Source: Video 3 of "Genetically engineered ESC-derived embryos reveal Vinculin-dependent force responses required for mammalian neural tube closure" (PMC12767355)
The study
The authors inject gene-edited mouse embryonic stem cells into early host embryos to obtain embryos derived almost entirely from those cells, and use them to study mechanical forces and the junction-actin linker protein Vinculin during closure of the cranial neural tube.

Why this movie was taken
It is part of a live-imaging comparison of control and Vinculin mutant embryos. This embryo is Vinculin mutant and expresses GFP-Plekha7, an adherens junction marker that outlines the apical borders of cells. The view is en face on the lateral midbrain neural plate, in a cultured embryo mounted immediately before or during early neural fold elevation (2–5 somites). Single panel, inverted greyscale: dark means more GFP-Plekha7. Confocal maximum intensity projections, anterior up, every 6 min for 3 h (printed clock 0 to 180 min). Scale bar 10 µm.

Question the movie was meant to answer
How do cell junctions, cell shapes and cell behaviours in this epithelium change over time when Vinculin is absent?

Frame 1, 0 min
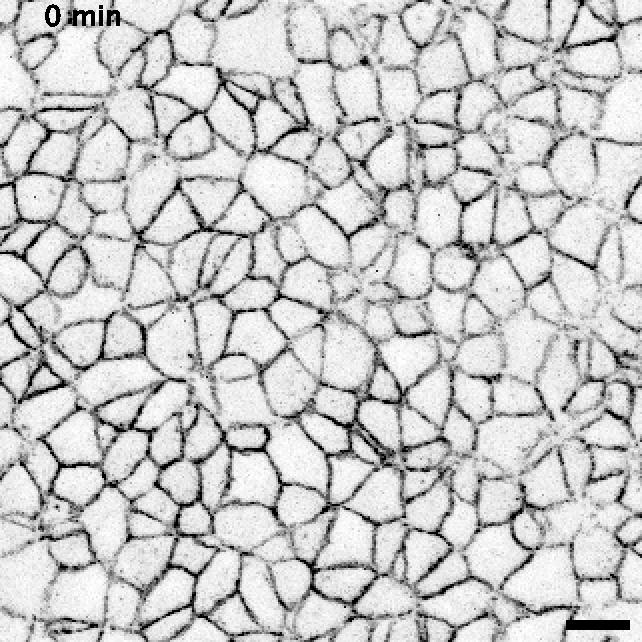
The lateral midbrain neural plate is a pseudostratified epithelium, seen here from its apical face as it prepares to elevate into a neural fold. Each cell is belted by adherens junctions, where cadherins bind neighbours and catenins couple them to contractile actomyosin. GFP-Plekha7, which joins this belt through p120-catenin, outlines the apices. In normal embryos, lateral midbrain cells shrink their apices over hours, helping to bend and lift the fold, so junctions must hold while tension rises. From other work, tension opens α-catenin, which then recruits Vinculin to reinforce its link to actin. This embryo lacks Vinculin, so the movie asks whether junctions and cell shapes withstand that load.

At the start the sheet is still an epithelium: most cells have closed outlines and many borders are sharp and straight, so Vinculin is not needed to assemble junctions here. Apical areas already vary widely, with small or sliver-like apices beside broad ones. Junctional Plekha7 is uneven: at several places where many cells meet, the signal is faint and frayed, and some neighbouring borders run as separate parallel lines. These may be weakened, pulled-apart contacts, but very narrow apices or tilted junctions flattened by projection could look similar. A single time point cannot tell whether cells are constricting.

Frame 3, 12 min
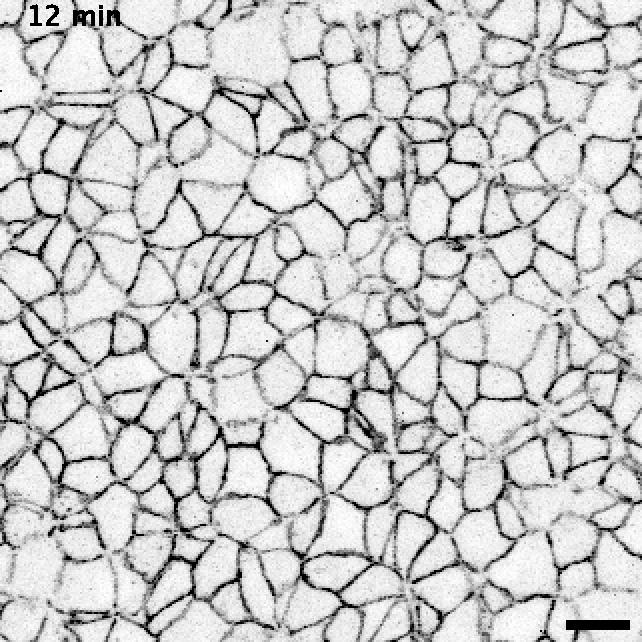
The neural plate remains a connected sheet over these 12 minutes, but its junctions are being remodelled unevenly, most visibly where many cells meet. Several frayed meeting points persist, and some now appear as pale centres with borders radiating out of them. One such centre becomes clearer beside an existing star-shaped vertex, while the paired borders running between the two stay separate. This persistence makes flicker unlikely and favours locally separated or depleted junctions, although extremely thin apices could still lie between the lines. A Plekha7-poor centre need not be a hole through the tissue.

Near the middle of the sheet, a small cell loses Plekha7 along one side while its opposite border stays strong, so contacts of a single cell can change independently. Vertices probably concentrate the pull of several actomyosin belts. In cultured epithelial cells, Vinculin is enriched at three-cell contacts, and the junction distortions caused by its loss are rescued by blocking myosin (PMC6689668). Tension is not measured here.

The whole sheet is also drawing in mediolaterally: both flanks move 1.5–2.5 µm inward and the tissue narrows by about 5%. That fits modest, widespread apical shrinkage, though tilting would look similar.

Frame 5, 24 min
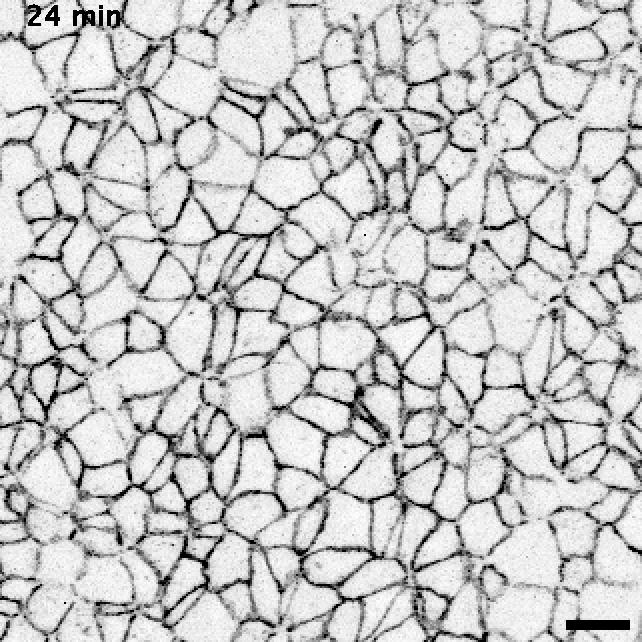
The Vinculin-mutant sheet is losing close contact at one weak site while most of its network holds. Among the cells on the left flank of the field, a narrow space between paired borders widens by 18 min and becomes a pale patch about 5 µm across by 24 min, as its nearby borders turn faint and broken. This progression favours neighbouring belts pulling apart: without Vinculin, actomyosin pull probably outpaces the α-catenin–actin link. A very thin apex expanding between those borders remains possible. Another many-cell vertex further right also gains a larger Plekha7-poor centre.

Beside the opening site, a faintly outlined cell widens and rounds, pressing its border against a sliver-like neighbour that nearly disappears. It may be preparing to divide, since mitotic cells in the early mouse midbrain dilate their apices (PMC10570144), but chromosomes are unlabelled. Near the middle, the small cell that lost Plekha7 along one side flattens until only its strong opposite border remains, so its apex has probably closed.

The left flank moves nearly 3 µm further inward while the right hardly shifts, and the sheet narrows by about another 4%. This is consistent with apical shrinkage or with tilting.

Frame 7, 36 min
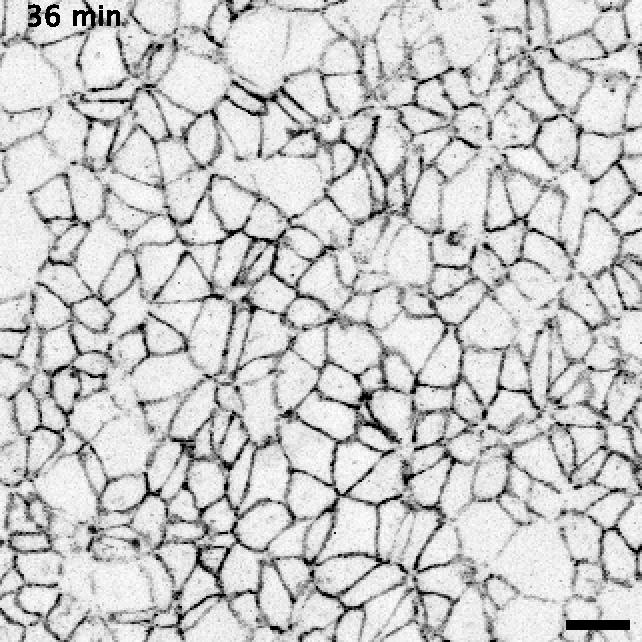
The sheet is now weakening along whole borders, as broad cells begin to lose the contacts they share. The cell that was rounding beside the opening site swells further by 30 min, and the border with its anterior neighbour, sharp at 24 min, is only a faint line by 36 min; the sliver-like neighbour can no longer be traced. Three other sites do the same. In the left anterior sheet, a broad apex loses most of the border separating it from the cell beside it. Two broad cells in the posterior left corner partly open into each other. Near the posterior right, thin borders between broad cells dim but can still be followed. Broad, Plekha7-poor patches expand from about 3% to 9% of the field.

Mitotic rounding could broaden single apices, but it does not explain borders fading between pairs of cells. Contacts yielding as neighbours pull on them fits better, though a border too faint to detect may persist.

The pale patch does not keep widening; it narrows by 36 min and is partly edged by faint Plekha7, so a thin, weakly outlined apex is plausible there.

The left flank moves a further 3 µm inward while the right barely shifts, so the tissue is still narrowing or tilting.

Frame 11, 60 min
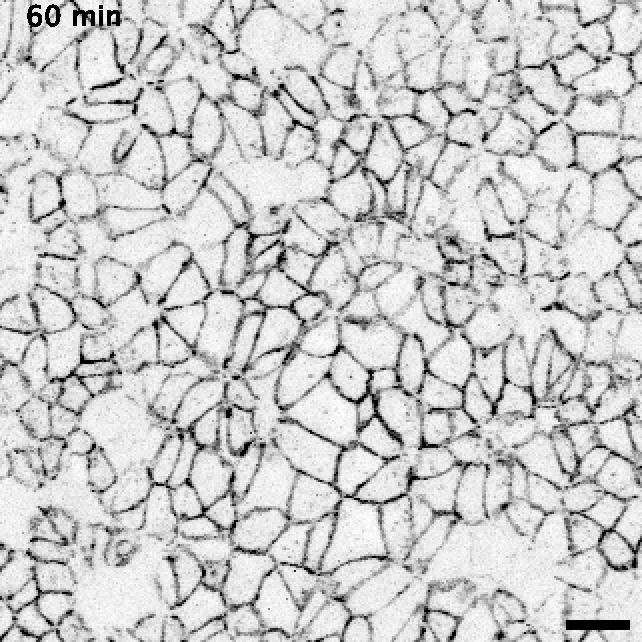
The Vinculin-mutant sheet is now losing border continuity in several places at once, while most of its junction network still holds. Toward the posterior edge, at least three neighbouring broad cells lose the faint borders between them by 48 min, leaving one Plekha7-poor expanse about 23 µm across. By 60 min cells along its anterior edge extend into it and its area falls by about a third, so the surrounding sheet can reclaim ground.

On the left flank, the cell that had been rounding loses its last faint border with its anterior neighbour between 42 and 48 min. The smooth patch there, about 13 µm across, therefore spans two apices and is not a single mitotic cell. A pair in the left anterior sheet and another in the posterior left corner lose their shared borders in the same way. Junction loss or tissue separation is plausible, though borders too faint to detect could remain.

Near the middle, a weakly bordered apex behaves differently. It narrows steadily into a star-shaped pale centre while an adjacent cell elongates with a sharp, intact border. Probably this apex is constricting with a poorly retained Plekha7 belt, as neighbours pull on it.

Near the right flank, one cell rounds up between 48 and 60 min with most of its outline kept, so division is possible there but unshown.

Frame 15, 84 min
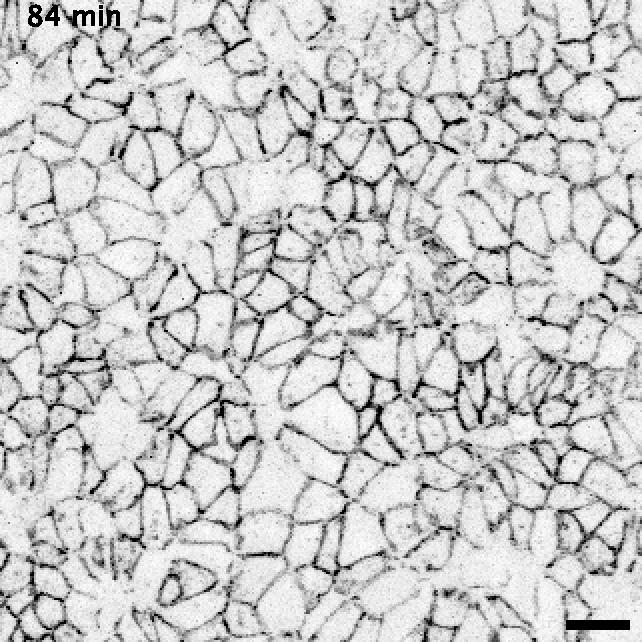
The Vinculin-mutant sheet is now recovering more ground than it loses, although some contacts still come apart. The posterior expanse shrinks to less than half its 48 min area as cells along its anterior edge extend into it and regain borders. Near the posterior left corner, a broad pale area shrinks into a star with borders radiating from it. Pale sites thus close as well as open, so they are not simply growing tears. Beside that star, a small cell cluster becomes ringed by a Plekha7-poor margin with a second outline outside, perhaps split junctions.

On the right, a wedge-shaped apex narrows steadily into a spindle while its Plekha7 belt becomes denser, and its neighbours compress into slivers. Cells can therefore still shrink their apices and concentrate junctions, presumably through actomyosin, without Vinculin. Near the middle, in contrast, the star-shaped pale centre enlarges, leaving the tips of two sharply outlined cells apart, which suits neighbours pulling on contacts that cannot hold.

The two-cell patch on the left flank turns star-shaped without regaining a border inside it. The cell that rounded near the right flank stays undivided and broad, so ordinary mitosis now looks less likely for it, though arrest cannot be excluded.

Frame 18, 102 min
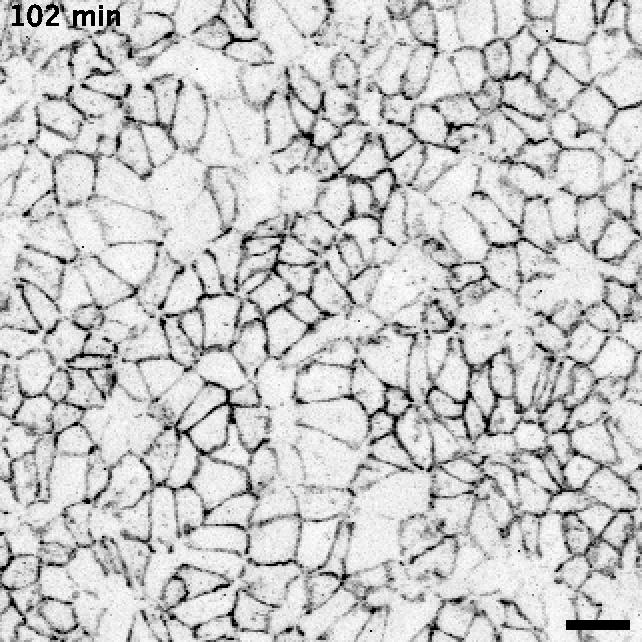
The mutant sheet is again losing whole borders between neighbours, after the partial recovery at 84 min. The largest change is in the left anterior sheet, where a pale star spreads into the cell beside it until it is more than 20 µm across, and a second broad site forms next to it as two neighbouring cells open into each other. Only one slender, outlined apex separates the two sites. Posterior to the central pale site, two broad cells share a border that is already fading at 90 min and untraceable by 96 min, leaving a Plekha7-poor expanse about 15 µm long. These repeat the losses between 30 and 60 min, so border failure is recurrent; adhesion may persist where Plekha7 is undetectable.

At the central site, the facing cells blunt their pointed tips, turning the star into a pale strip with nearly straight sides. They may be recoiling after losing a shared contact, though a stretched, weakly outlined apex also fits.

Just posterior, a broad, faint apex shrinks markedly while its neighbour widens and loses border signal. Constriction and expansion thus occur side by side, probably because contractile cells stretch weaker ones. Dense belts persist nearby, arguing against general bleaching or loss of focus.

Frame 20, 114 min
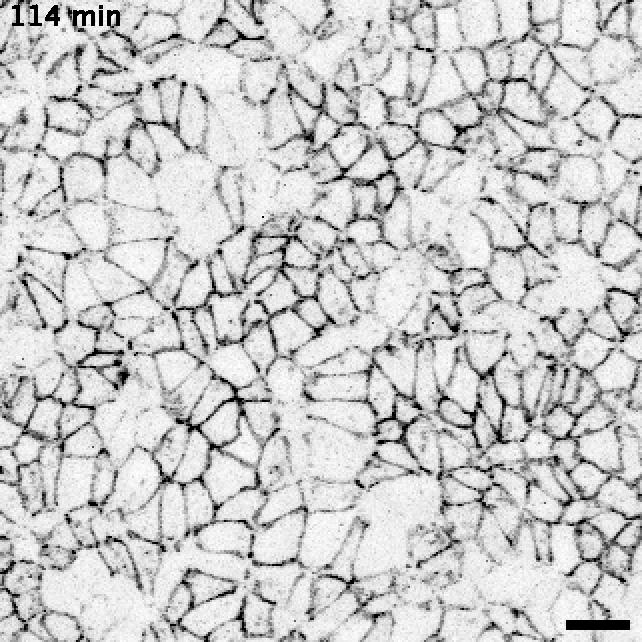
The mutant epithelium is still losing borders in some cells while others regain them, but its weak sites are now joining. In the left anterior sheet, the slender apex separating two pale sites becomes faint, leaving a Plekha7-poor region about 30 µm long, the largest so far, with that apex still just visible inside it. In the posterior left corner, apices around the star-shaped site lose their shared outlines by 114 min, leaving a rounded area about 18 µm wide with only faint lines inside. Borders also fade between neighbouring broad cells in the right anterior sheet.

In contrast, a cell posterior to the right-hand pale tract, open on its anterior side at 102 min, becomes enclosed by a faint border. Inside the central pale strip, a small rounded apex becomes faintly outlined, so at least part of that strip is probably a weakly bordered cell rather than a gap.

Compact cells with dense belts persist beside these areas. They probably still pull on weaker neighbours; without Vinculin, contacts may re-form but hold poorly under load. The expanse posterior to the central site remains open, without running into a tear.

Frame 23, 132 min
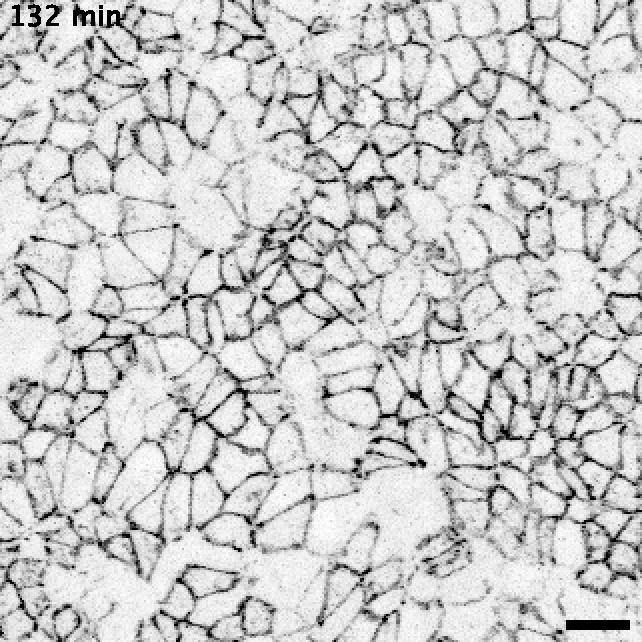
The mutant sheet now loses and regains contacts at about the same rate, but some neighbouring weak sites join into longer tracts. In the central strip, the small apex outlined at 114 min loses its posterior border by 120 min, so that recovery was brief. The strip then merges with the broad cell posterior to it into a Plekha7-poor tract nearly 20 µm long, while the cell alongside draws into a rounded shape with a sharp border, as if released from a pull on that side. The expanse posterior to it also broadens, opening around the base of a finger-shaped cell.

In the left anterior sheet, faint lines reappear across the expanse by 132 min. That favours weakly bordered apices spread beneath it over an empty hole.

Just anterior to the posterior expanse, cells compress into slivers with dense belts, so contraction persists next to the failure. Among the compact cells on the right, a small pale apex about 4 µm across, with strong Plekha7 arms radiating from it, narrows slightly yet keeps its outline. A star shape can thus be an intact, constricting apex as well as a failing vertex, and pale centres alone do not show lost contact.

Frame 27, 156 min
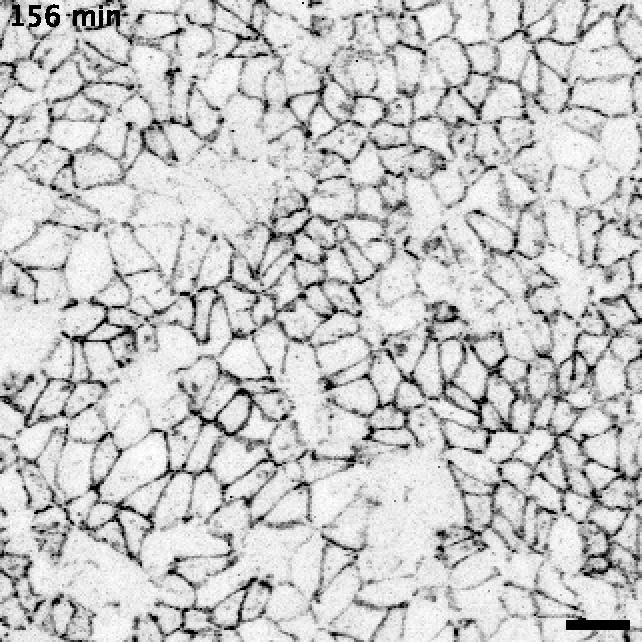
The mutant sheet is again losing borders on balance, and its posterior weak site now grows mainly by consuming the cells at its edge. A finger-shaped apex that projected into the posterior expanse loses its rounded tip and right-hand border by 144 min. Only a faint, angular outline remains, and the Plekha7-poor area is now over 20 µm across. Cells along its right flank line up behind a smooth margin, and a compact cluster at its posterior corner shifts 3–4 µm away. Both fit surrounding cells drawing back from contacts that carry little load, though taut but undetected borders could remain.

Anterior to the expanse, the dense slivers broaden into blunt, boxy apices, so their compression is partly reversible, perhaps because resistance nearby has dropped.

In the left anterior sheet, pale areas rejoin by 144 min into a similarly large expanse, crossed by faint, nearly parallel lines. These are probably stretched, Plekha7-depleted borders, favouring distended cells over an empty hole there. Posterior to it, a narrow apex swells into a smooth oval about 7 µm wide with a closed border, so a single apex can broaden without losing its contacts. The central tract narrows posteriorly as its neighbours close in, so closure still occurs.

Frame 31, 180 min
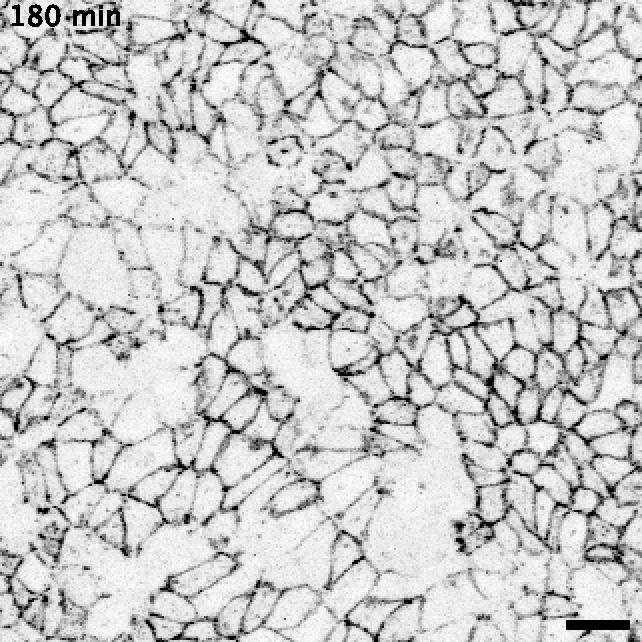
The Vinculin-mutant sheet ends the movie with several large weak sites, some growing faster than neighbours can re-seal them. At the anterior edge of the posterior expanse, a cell with a frayed rear border loses it by 162 min, and its apex becomes a rounded lobe of the Plekha7-poor area. On the left, the smooth oval apex loses the border with a small triangular neighbour between 156 and 168 min and takes in its place, becoming more than 10 µm across. Posterior to it, compact cells with dense belts lose their borders from about 168 min. They leave a frayed cluster beside an expanse about 20 µm across, so a strong Plekha7 belt does not guarantee lasting contact. The central tract reopens and widens posteriorly, so the closure I noted at 156 min was temporary.

On the right, previously speckled, pale tissue regains several closed outlines, so junction repair continues without Vinculin. Many compact cells also keep intact belts, with apices clearly smaller than at the start. Together this suggests that Vinculin is needed less to build junctions or constrict apices than to hold contacts under actomyosin load, although tension was not measured and faint contacts may remain undetected.

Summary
The lateral midbrain neural plate bends partly by shrinking its cell apices (PMC7655103), so its adherens junctions must hold while actomyosin pulls. In other systems, stretched α-catenin recruits Vinculin, which strengthens the link to actin. In this Vinculin mutant, GFP-Plekha7 outlines a mostly continuous sheet at 0 min, with faint, frayed vertices where many cells meet. During the first 36 min the sheet narrows mediolaterally by about 12%, and from 30 to 48 min broad neighbours lose their shared borders at four sites. Broad Plekha7-poor patches reach about 10% of the field at 42 min, fall to about 3% by 84 min as surrounding cells close in, then return to about 11% by 180 min. Meanwhile other cells shrink their apices and keep dense belts. Probably, contractile cells stretch weaker neighbours whose contacts cannot hold. Compact cells, mainly on the right, stay connected.

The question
The movie answers largely. Without Vinculin, cells start with mostly continuous junctions (0 min), show Plekha7-poor centres at many-cell vertices (12–24 min), and lose whole borders in two waves (30–48 min, then from 90 min). Apical shapes diverge: some cells broaden or merge into Plekha7-poor expanses, while well-outlined apices shrink from a median of roughly 37 to 20 µm². Apical shrinkage therefore continues but is not uniform. Loss is partly reversible (60–84, 114, 180 min). In the control embryo filmed the same way, the sheet narrows by a similar amount early on, but its few broad pale patches fall from about 5% to under 1% of the field. A less affected mutant starts with more such patches, about 8–11%, and reduces them to about 2%. What sets this embryo apart is therefore the late second wave. With one embryo per condition, and neither tension nor membranes visible, lost adhesion cannot be separated from lost marker.

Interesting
First, pale sites open, close and reopen: the posterior expanse loses more than half its area between 48 and 84 min, and the central tract narrows and reopens (156–180 min). Junctions may re-form but fail under load, or stretched apices may pulse. The reversibility is fairly certain, its cause is not. Imaging a membrane marker with E-cadherin and myosin, plus laser ablation, would distinguish these.

Second, smooth rounded patches can look like mitotic cells but arise as borders between two or more cells disappear (left flank, 42–48 min). Faint, nearly parallel lines across the left anterior expanse at 156 min could be stretched, Plekha7-depleted borders or membrane tethers, making it distended cells rather than a hole. I am moderately confident. Slowed cell cycles could contribute, since losing Vinculin in the chick neural tube arrests progenitors in G2 and later breaks up apical actin (PMC10609122). Mosaic membrane and chromatin labelling, ZO-1 staining and electron microscopy would test this.

Third, failure is regional: compact cells with dense belts persist on the right while large expanses form on the left and posteriorly. This could reflect regional tension, local compensation or sheet tilt; confidence is low, from one embryo. Compare recoil after ablation in both regions, and map failure sites across several embryos using full z-stacks.

